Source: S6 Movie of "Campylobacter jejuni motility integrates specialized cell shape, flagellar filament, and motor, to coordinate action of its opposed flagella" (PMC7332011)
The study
C. jejuni has one flagellum at each pole. The authors label the flagella fluorescently and film swimming cells at high speed to learn how two opposed flagella work together, and what cell shape, filament composition and the surrounding medium contribute.

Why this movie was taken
It looks at the helical shape of the filaments around a change in swimming direction. The cells are presumably the study's "WT" (strain EJC28, flaA S397C, a cysteine in the major flagellin for dye labelling); the caption names neither strain nor medium. Filaments are labelled with DyLight 488 maleimide (green) and cell bodies with the membrane stain FM 4-64 (red); this colour assignment is inferred from the dyes and methods. The text says total internal reflection fluorescence microscopy (TIRFM) was used, which lights up only what lies close to the glass. Single panel, area 9.9 × 8.6 µm, 0.41 s in total, 81 frames; the methods give 5 ms intervals for TIRFM. No printed clock or scale bar is evident in the first and last frames.

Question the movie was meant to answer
What is the handedness of the flagellar filament helix before, during and after a directional switch, and does it change?

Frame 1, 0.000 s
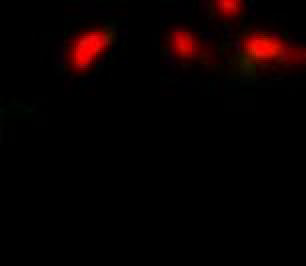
Campylobacter jejuni is a small helical bacterium that swims with a single flagellum at each pole. An ion-driven rotary motor turns each flagellum through a flexible hook, and its rigid helical filament, built mainly of FlaA, converts that rotation into thrust. Two similar filaments extending outward from opposite poles and turning in the same sense, each viewed from outside its own pole, would oppose each other. The cell must therefore make them work unequally; it could then reverse by turning both motors the other way, by exchanging the filaments' roles, or by doing both. In E. coli, motor reversal can flip a filament between left- and right-handed forms, while in some other polar flagellates the filament wraps around the body; this experiment asks whether handedness changes here during a switch. TIRFM suits that question because only the glass-facing side of each helical turn lights up, and the slant of those segments reveals handedness.

At this moment, FM 4-64 marks several separate lengths of cell body, roughly 1 µm each, lying close to the glass, and one more just reaching the edge of the field. They may be different cells, or near-surface turns of helical bodies whose other parts lie out of reach. DyLight-labelled filament is barely detectable, with only a faint trace beside one of the bodies, so most filament is probably beyond the illuminated layer or has not yet entered the field. Neither handedness nor swimming direction can be read yet.

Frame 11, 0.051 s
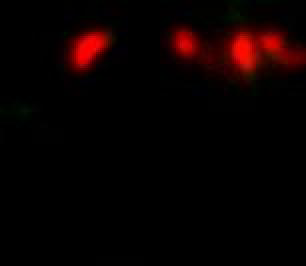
One cell is swimming freely past neighbours that stay put. Its FM 4-64-marked body enters from beyond the upper edge and advances about 1.5-1.8 µm in 51 ms, roughly 30-35 µm/s, without reversing. This settles part of the earlier uncertainty: this piece belongs to an independent swimmer, not to a turn of a neighbouring body.

The swimmer's lit portion alternates between slanted and more compact as it advances. That would fit a helical body rolling against its flagellar rotation, as torque balance requires, although changing height above the glass could contribute. The right-hand neighbour also shifts and changes shape but makes no net progress, so it may be partly attached.

Very faint DyLight signal now appears behind the swimmer, where a trailing, pushing filament would be expected. The trace ahead of it was already beside the neighbour and stays there, so it is probably not a leading filament. No helical turns are resolved, so handedness remains unreadable.

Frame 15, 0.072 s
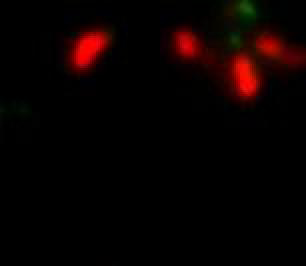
The swimmer keeps running in the same direction, apparently pushed by a lagging flagellum. Its body advances about 0.8 µm in 21 ms, close to 40 µm/s, and DyLight-labelled filament now lights up clearly behind it, strengthening the earlier inference of a trailing filament.

This filament gives the first hint of handedness. Its main glass-facing segment lies oblique to the swimming axis for several consecutive frames, slanting in the direction expected of a left-handed helix, if the image is an unmirrored view through the glass. By 0.072 s a second, fainter patch appears nearer the body, roughly 1 µm away, plausibly the next helical turn. With so few turns lit, this reading is provisional.

The body's lit part still changes slant from frame to frame, as a rolling helical body would. No leading filament is resolved; one wrapped around the body could be masked by FM 4-64. No directional switch has occurred.

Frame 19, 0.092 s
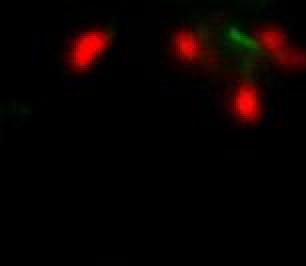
The swimmer is still running forward, with its lagging flagellum apparently extending behind it as a pusher. Its leading end advances about 0.8 µm in 20 ms, roughly 40 µm/s, with no stop or reversal, while the FM 4-64-marked part keeps elongating and compacting, consistent with continued rolling.

The faint filament patch noted earlier has developed into a clear oblique segment, and the turn farther back has faded or left view. By 0.087 s weak DyLight signal links this segment toward the body's rear pole, strengthening the case that it belongs to the swimmer rather than the neighbour beside it. It keeps the same slant in four successive frames, again favouring a left-handed helix if the view is unmirrored.

The segment barely moves relative to the glass as the body pulls away. Rotation probably sends each lit turn rearward along the filament, but filament rotation may be too fast for 5 ms sampling to follow turn by turn; brief contact with the neighbour is another possibility.

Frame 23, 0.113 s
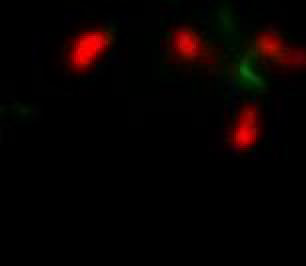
The swimmer is still running forward, and its lagging flagellum now shows more clearly as a helix pushing from behind. Its leading end gains another 0.8 µm or so in 21 ms (about 40 µm/s), while the FM 4-64-marked body changes from one slant to the opposite one, as expected if the helical body counter-rolls.

The lit part of the filament shifts toward the rear pole. At 0.102 s the DyLight signal forms a bent strand reaching almost to the body. By 0.108-0.113 s it settles into a new bright oblique segment, with a fainter limb of opposite slant behind it. The bright limb is probably the glass-facing side of a turn and the faint one the side rising away. The bright limb has the same slant as before, so a left-handed helix remains favoured if the view is unmirrored.

Because filament keeps following the cell past its neighbour, lasting contact there now seems unlikely. There is no directional switch, and no leading filament is resolved.

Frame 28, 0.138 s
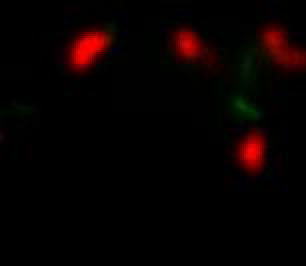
The swimmer keeps running, still pushed by its lagging flagellum with no reversal. Its leading end advances about 0.65 µm in 25 ms, roughly 26 µm/s, so it has slowed from about 40 µm/s, although a changing lit outline could account for part of this. The FM 4-64-marked body swings from one slant to the opposite by 0.123-0.128 s and back by 0.138 s. If one such swing and return is one roll, the body counter-rotates at roughly 30-40 turns per second.

The filament repeats its earlier pattern. One oblique segment stays almost fixed over the glass until 0.123 s, then fades as another appears about 1.1 µm closer to the body, plausibly the next helical turn. The new segment has the same slant, with a faint, steeper limb behind it, so the left-handed reading gains support if the view is unmirrored. The apparent pauses probably reflect filament rotation too fast for 5 ms sampling. The leading flagellum remains unresolved.

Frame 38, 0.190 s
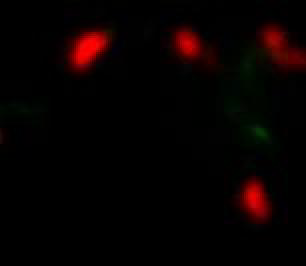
The swimmer is still running in the same direction, with its lagging filament pushing and no sign yet of a directional switch. Its FM 4-64-marked body advances about 1.55 µm in 51 ms, roughly 30 µm/s. That is slower than the 40 µm/s of its early run, but the progress is steady and gives no evidence that the motors are braking. The body repeats its sequence of shapes about every 30 ms, so it apparently rolls at 30-35 turns per second.

The filament also repeats its pattern: one lit segment stays nearly fixed over the glass until 0.154 s, and by 0.164 s the signal lies about 1 µm closer to the body. It keeps the same slant after this shift, and at 0.190 s a very faint patch appears roughly 0.9 µm behind it, plausibly the next turn. This supports an unchanged, left-handed helix during the run, if the view is unmirrored. The leading flagellum remains unresolved.

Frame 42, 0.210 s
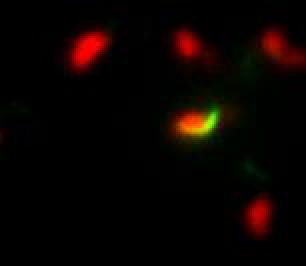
A second swimmer is apparently joining the scene, while the first keeps running without a directional switch. Since the newcomer appears in mid-field and brightens over 15 ms, it most likely descended into the illuminated layer rather than arriving along the glass. DyLight signal appears first, then overlaps the FM 4-64-marked body. By 0.205-0.210 s an oblique strand crosses the body, with faint membrane signal beyond it, so this filament may be wrapped around its own cell, as a leading flagellum could be. A filament passing beneath the body would look similar. The newcomer's leading edge shifts roughly crosswise to the first cell's path, but sinking may exaggerate that motion. If its axis lies that way, the strand's slant also fits a left-handed helix.

The first swimmer advances about 0.55 µm in 20 ms. Its faint lagging filament relights about 1.1 µm nearer the body with unchanged slant, so its handedness appears stable.

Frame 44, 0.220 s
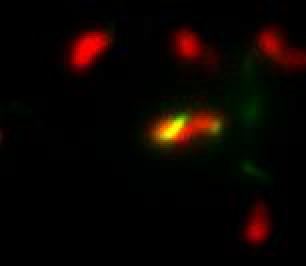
The second swimmer now gives the best evidence so far for a flagellum wrapped around its own body. More FM 4-64-marked membrane lights up, revealing about 2 µm of cell. By 0.215 s DyLight marks two oblique segments across it, about 1.3 µm apart, one near the advancing end and one near the rear. A filament merely passing beneath the cell would be unlikely to look like this. The likely source is the leading pole. By 0.220 s the front segment has brightened and the rear one faded.

Both segments slant as expected for a left-handed helix around this cell's axis, if the view is unmirrored. They stay almost fixed over the glass as the leading edge moves past, so wrapped turns may be sweeping rearward and adding thrust, although 5 ms sampling could mislead. The diffuse DyLight patch behind this cell could be its own lagging filament or the first swimmer's.

The first swimmer keeps running, with unchanged filament slant. Neither cell has reversed.

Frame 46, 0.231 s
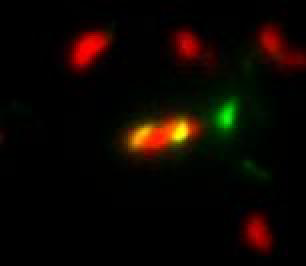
The second swimmer now appears to be using both flagella together, one wrapped around its body and the other trailing as a pusher. Its body advances about 0.7-0.8 µm in 10 ms, roughly 65-75 µm/s, while a bright DyLight-labelled segment forms about 1.4 µm behind the rearmost wrapped turn. Its alignment with this cell, and its slant unlike that of the first swimmer's filament, suggest that it belongs here.

The wrapped turn near the front stays almost fixed over the glass while the body slides past, so by 0.231 s it lies near the rear, and another lit turn appears about 1.3 µm ahead. This probably shows the wrapped helix driving the cell like a corkscrew with little slip, though 5 ms sampling could hide extra rotations.

Wrapped and trailing segments slant the same way, favouring left-handed helices at both poles if the view is unmirrored. The first swimmer runs on at about 30 µm/s with unchanged filament slant. Neither cell has switched direction.

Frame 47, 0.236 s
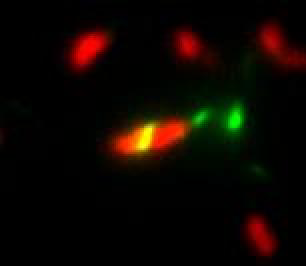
The second swimmer keeps running with one flagellum apparently wrapped and the other pushing, and the pusher now shows itself more clearly as a helix. A new DyLight-labelled segment lights up about 0.4-0.5 µm behind the rear pole, roughly 1.1 µm ahead of the trailing segment seen before. That spacing resembles the first swimmer's lagging filament, so the two are plausibly successive turns of one lagging flagellum. The end of the wrapped filament projecting past the rear pole could also produce the nearer segment.

The body advances about 0.4-0.5 µm in 5 ms, still very fast. The front wrapped turn stays almost fixed over the glass and brightens, so it now lies near mid-body, while the rear wrapped turn fades as that pole slides past. This repeats the corkscrew-like pattern, with the same sampling caveat. Wrapped and trailing segments keep the same slant, favouring left-handed helices at both poles if the view is unmirrored.

The first swimmer continues forward, its filament faint but unchanged in slant. Neither cell has switched direction.

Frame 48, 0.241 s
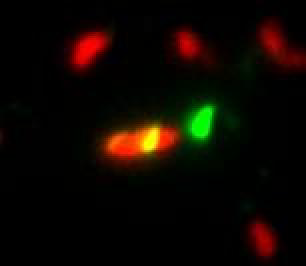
The second swimmer keeps running without a switch, and its lagging flagellum is repeating the first swimmer's pattern. The DyLight-labelled segment nearest its rear pole stays almost fixed and brightens strongly, while the one about 1 µm farther back fades. This supports successive turns of one rotating pusher, although the wrapped filament's free end could add to the bright segment.

Both ends of the body advance about 0.3 µm in 5 ms, roughly 60 µm/s, so the run remains fast. The wrapped turn drifts slightly rearward over the glass and about 0.45 µm rearward along the body, as expected if the wrapped filament also pushes fluid backward and slips a little. Both segments keep their slant, so left-handed helices at both poles remain favoured if the view is unmirrored.

The first swimmer moves on, but its filament is now too faint for its slant to be read.

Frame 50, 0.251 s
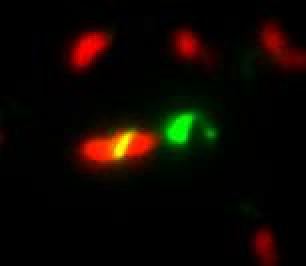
The second swimmer runs on with no switch, its wrapped and lagging flagella both turning fast. Seen from the glass, the DyLight-labelled wrapped turns travel rearward along the body by about 0.45 µm every 5 ms and lie about 1.2 µm apart, so a turn passes a given point roughly 70-75 times per second. The pusher's segments return to nearly the same places behind the rear pole after 10 ms, as if it turned at about 100 per second. Any counter-roll of the body adds to the wrapped filament's rate relative to its motor, so both fit the roughly 100 revolutions per second seen in the study's high-speed recording, although 5 ms sampling is close to its limit here.

Both body ends advance about 0.7 µm in 10 ms, so the cell swims near 70 µm/s. The old wrapped turn fades near the rear pole while its successor, about 1.2 µm ahead, drifts slightly backward over the glass, again fitting a corkscrew with little slip.

A faint limb of opposite slant now links the pusher's bright segment to a spot about 1 µm behind, probably one turn rising from the glass and returning. Bright segments keep their slant, favouring left-handed helices if the view is unmirrored. The first swimmer is leaving the field without having reversed.

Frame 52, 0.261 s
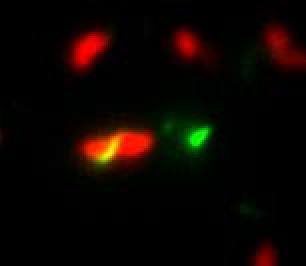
The second swimmer has nearly stalled, so a directional switch may be starting. Having run near 70 µm/s, its body now shifts by about 0.1 µm or less in 10 ms.

The wrapped turn has changed its apparent travel: after sweeping rearward along the body, it stops at 0.256 s and then moves about 0.3-0.4 µm toward the leading pole. That is what a reversed motor at that pole should do to a left-handed wrapped helix, turning its thrust against the run. The lagging filament's bright segment still travels outward, about 0.6 µm over 10 ms, with a faint new turn appearing about 1 µm behind it, nearer the body. Taken literally, that motor has not yet reversed, and the two flagella oppose each other, explaining the stall. However, 5 ms sampling could alias either motion.

The trailing segment steepens at 0.256 s, but by 0.261 s both filaments again show their earlier slant, so there is no sign of a handedness change as the cell stalls. The first swimmer runs on toward the field's edge.

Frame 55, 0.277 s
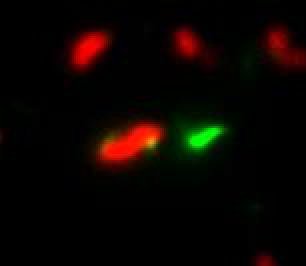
The second swimmer has switched direction. After its stall it backs up steadily: its middle retreats about 0.4 µm in 16 ms, roughly 27 µm/s. Its former rear end gains only about 0.3 µm of this, probably because the lit outline changes as the cell tilts, so it is only beginning to run the other way.

The wrapped turn stays nearly fixed over the glass while the body retreats, reaching the old leading pole and fading by 0.277 s. A small DyLight spot about 1.4 µm away at the opposite end is plausibly the next wrapped turn. This resembles the earlier corkscrew run backward, strengthening the case that this motor reversed. The trailing filament's bright segment, by contrast, slows its outward travel and stops about 1.4 µm behind the former rear end. Its motor may therefore be only now reversing, later than the other, though aliasing remains possible.

Neither flagellum has visibly exchanged roles: the old leader shows no unwrapping, and the old pusher is still behind the body. The wrapped turn keeps its slant across the body, so the reversed filament still appears left-handed, if the view is unmirrored. The trailing segment has flattened until it lies almost parallel to the body, so its handedness cannot be read for the moment. The first swimmer is almost out of view.

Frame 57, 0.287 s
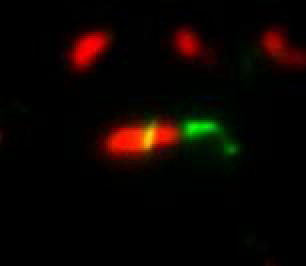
The second swimmer is now running in its new direction while its flagella keep their old positions. The new leading end (the old rear) advances about 0.5 µm in 10 ms and the other end about 0.25 µm, so the cell moves at roughly 25-50 µm/s, faster than at the start of the reversal.

The DyLight spot seen earlier grows into an oblique stripe crossing the body, confirming it as a wrapped turn. It stays almost fixed over the glass while the body slides past, so the still-wrapped filament probably works as a reversed corkscrew.

The former pusher now projects ahead. The gap between its bright segment and the body shrinks from about 0.7 to 0.2 µm, suggesting that its motor has reversed too. It has not visibly wrapped.

The wrapped stripe keeps its slant. The projecting segment has flattened almost along the axis, weakening its reading, but a faint opposite limb reaches a spot about 1 µm away, so pitch seems unchanged. Left-handedness remains favoured, if the view is unmirrored.

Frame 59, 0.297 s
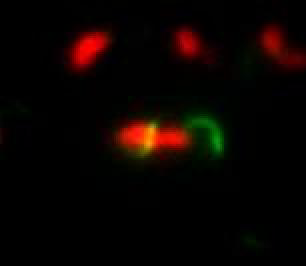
The second swimmer runs on in its new direction, and its former pusher, now in front, appears to be buckling, plausibly the first step toward wrapping. Its body ends advance about 0.3-0.45 µm in 10 ms (roughly 35 µm/s), while the far end of the visible DyLight-labelled filament moves about 0.4 µm back toward them. The projecting filament therefore shortens from about 1.7 to 1.0 µm ahead of the pole and spreads wider across the axis, forming an arch. A reversed left-handed filament would pull outward and tend to stay extended, with drag alone bending it back. Thrust directed toward the body would buckle it more readily, and that would mean this motor is already returning to its original sense. The frames cannot separate these causes, and a change in which part is lit could contribute.

The wrapped turn of the other filament again stays nearly fixed over the glass as the body slides past, and shows no clear unwrapping. Its unchanged slant still favours a left-handed helix, if the view is unmirrored. The arch's brighter limb now slants the opposite way, but a bending filament lying near the glass cannot give a reliable handedness. The first swimmer's body has left the field.

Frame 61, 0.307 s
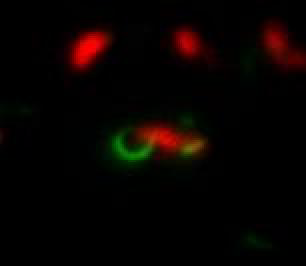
The second swimmer now appears to be exchanging its flagella's roles after reversing: the new leading filament folds back onto the body while the old wrapped one starts to peel away. The DyLight-labelled arch that reached about 1 µm ahead of the pole shrinks to a short segment by 0.302 s. At 0.307 s nothing projects ahead; instead an oblique stripe crosses the leading end, with a faint spot beside it, plausibly the first wrapped turn. This strengthens the earlier buckling interpretation.

At the new rear pole, the wrapped turn extends into a hook at 0.302 s, then an open loop reaching about 0.7-1 µm behind the visible body. Reversed rotation probably loosened this filament, and drag on the moving cell helps to draw it off, although the rear body tilting away from the glass could exaggerate the loop. The cell advances about 0.5 µm in 10 ms, so swimming continues during the exchange.

The new leading stripe and the loop's inner limb keep the earlier slant, giving no sign of a handedness change. The loop itself is too distorted to settle it.

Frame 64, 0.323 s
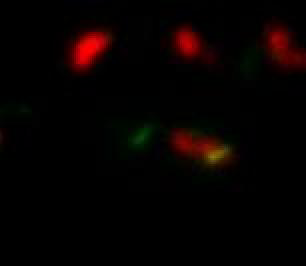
The second swimmer has apparently exchanged its flagella's roles: the new leading filament is wrapped and the former leader trails as the likely pusher. The FM 4-64-marked body advances about 0.7-1.1 µm in 16 ms (roughly 60 µm/s), regaining a speed close to that before the switch. The DyLight-labelled stripe stays nearly fixed over the glass, drifting slightly rearward, while the body slides past. By 0.323 s it has faded and another stripe lights about 0.9 µm ahead, near the leading end. This corkscrew pattern supports wrapping and probably active thrust. The wrapped turns now sweep away from their own pole again, as in a normal run. For a helix of unchanged handedness, that means this motor has returned to its original sense after a brief reversal.

Behind the cell, the loop separates visibly from the body, then shrinks to a limb of opposite slant at 0.318 s. By 0.323 s an oblique segment lies about 0.6 µm behind the pole with the original slant, so the opposite limb probably reflected unwrapping distortion rather than changed handedness.

Both filaments again share their pre-switch slant, supporting left-handedness before and after the exchange, if unmirrored. The trailing reading rests on one faint segment.

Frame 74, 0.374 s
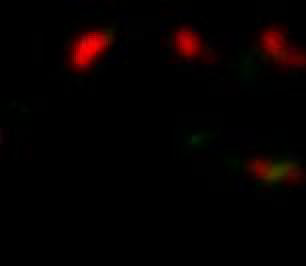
The second swimmer has settled into a steady run in its new direction, with its flagella in exchanged roles. Its rear end advances about 2.6-2.7 µm in 51 ms (roughly 50 µm/s), with no stall or reversal. The new leader stays wrapped: at 0.333, 0.348 and 0.364 s two DyLight-labelled turns cross the body at once, 1.1-1.2 µm apart, and each drifts only a little over the glass while the body slides past, again like a corkscrew.

The former leader is now clearly a trailing pusher. Its oblique segment lingers nearly in place, then relights about 1 µm nearer the cell at 0.338 and 0.354 s. These bright segments strengthen the reading from the faint one behind the cell before and keep the pre-switch slant, as do the wrapped turns.

Both filaments therefore appear left-handed before and after the switch, if the view is unmirrored. A left-handed filament pushing from the rear and another driving the cell while wrapped from the front need the same motor senses as before the switch. The motors therefore probably reversed only briefly, long enough to back the cell up and free the wrapped filament, and then returned while the filaments exchanged roles. In other C. jejuni work, both flagella are described as switching rotational direction during this exchange [PMC12445086]. No lasting handedness flip is needed; a brief flip during the distorted unwrapping cannot be excluded.

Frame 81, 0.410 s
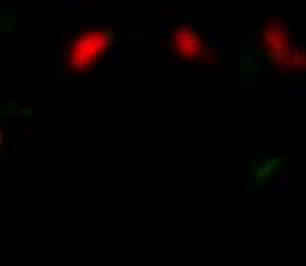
The second swimmer leaves the field on a sustained run in its new direction, its flagella still in exchanged roles. The rear of its FM 4-64-marked body advances about 1.3 µm in 26 ms (roughly 50 µm/s) and is all but gone by 0.405 s. The wrapped leader still crosses the body: its DyLight-labelled turn fades by 0.379 s, and another lights nearer the leading side at 0.384-0.389 s.

The former leader keeps trailing as the likely pusher. One oblique segment lingers until about 0.395 s, then gives way by 0.405 s to another about 1.1 µm nearer the cell. Such relighting, about every 20 ms since 0.338 s, probably reflects filament rotation combined with the body's roll; 5 ms sampling cannot give the true motor rate.

The pusher's slant is unchanged, so both filaments were probably left-handed before and after the switch, if the view is unmirrored. Reversal thus needed no lasting handedness change, though the distorted exchange leaves a brief flip possible.

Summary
*C. jejuni* swims by rotating a helical filament at each pole while its body counter-rolls. One cell, pushed by a lagging filament, slowed from about 40 to 25-30 µm/s before leaving the field near 0.29 s, its body rolling about 30 times per second; its leading filament was never resolved. A second cell entered the illuminated layer at about 0.20 s and ran at roughly 70 µm/s, with DyLight-labelled turns wrapped around its body and a helical filament trailing. It stalled at about 0.256 s and then backed up, probably because its motors reversed. Until about 0.287 s the filaments kept their old positions. The projecting filament then buckled (0.297 s) and folded onto the body (0.307 s), while the formerly wrapped one peeled off as a loop (0.302-0.313 s). By 0.323 s their roles had exchanged, and the cell left near 0.405 s at about 50 µm/s. With handedness unchanged, this final run needs the same motor senses as the first. The switch was therefore probably a short motor reversal and return, with the filaments rearranged in between.

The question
Largely answered, for one switch by one cell: both filaments appear left-handed before and after, with no lasting change. At 0.231-0.251 s, wrapped and trailing segments share the slant expected of left-handed turns seen on their glass-facing side. During backing (0.261-0.297 s) the wrapped turn keeps that slant, so reversal did not visibly flip it. The other filament lies almost along the axis from 0.272 s and then bends into an arch, so it cannot be read until it wraps. The unwrapping loop (0.307-0.318 s) is also too distorted, so a brief or local flip cannot be excluded. Both filaments show the original slant at 0.333-0.364 s, and the pusher at 0.410 s. The non-switching cell agrees (0.072-0.210 s). Absolute handedness assumes an unmirrored view; the study's companion TIRFM recording (S7), captioned as showing left-handed filaments on a right-handed body, has the same slant relative to the swimming axis, which supports it.

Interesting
1. The two motors may not reverse together. The wrapped turns stopped and changed their apparent travel at about 0.256-0.261 s, whereas the trailing ones kept moving outward, ever more slowly, until about 0.272 s. Each motor may receive the switching signal separately. Low confidence, because 5 ms sampling can alias rotation. Imaging at 1 ms or faster, with many switches timed at both poles, would test this.

2. The cell backed up for about 40 ms before its filaments exchanged roles, and the exchange itself took roughly 25-35 ms. A wrapped filament at the rear may still give thrust when its motor is reversed. Return to the original sense would then push the projecting filament against the body and wrap it. In the study's companion switch recording (S5), the wrapped filament came off around the turning point, so the delay probably varies between cells. Moderate confidence in the sequence, low in the mechanism. Varying viscosity, body shape or filament stiffness should change the delay.

3. Wrapped turns stayed nearly fixed over the glass while the body slid past, and this cell outpaced the one with no resolved wrapping. The study's S4 caption reports that single-flagellum wrapped cells can swim, though more slowly than single-flagellum unwrapped cells or two-flagella cells, so a wrapped filament can give thrust. How much it adds here is uncertain, because aliasing, surface contact or cell differences could contribute. Low confidence. Comparing such cells near and far from glass would test it.

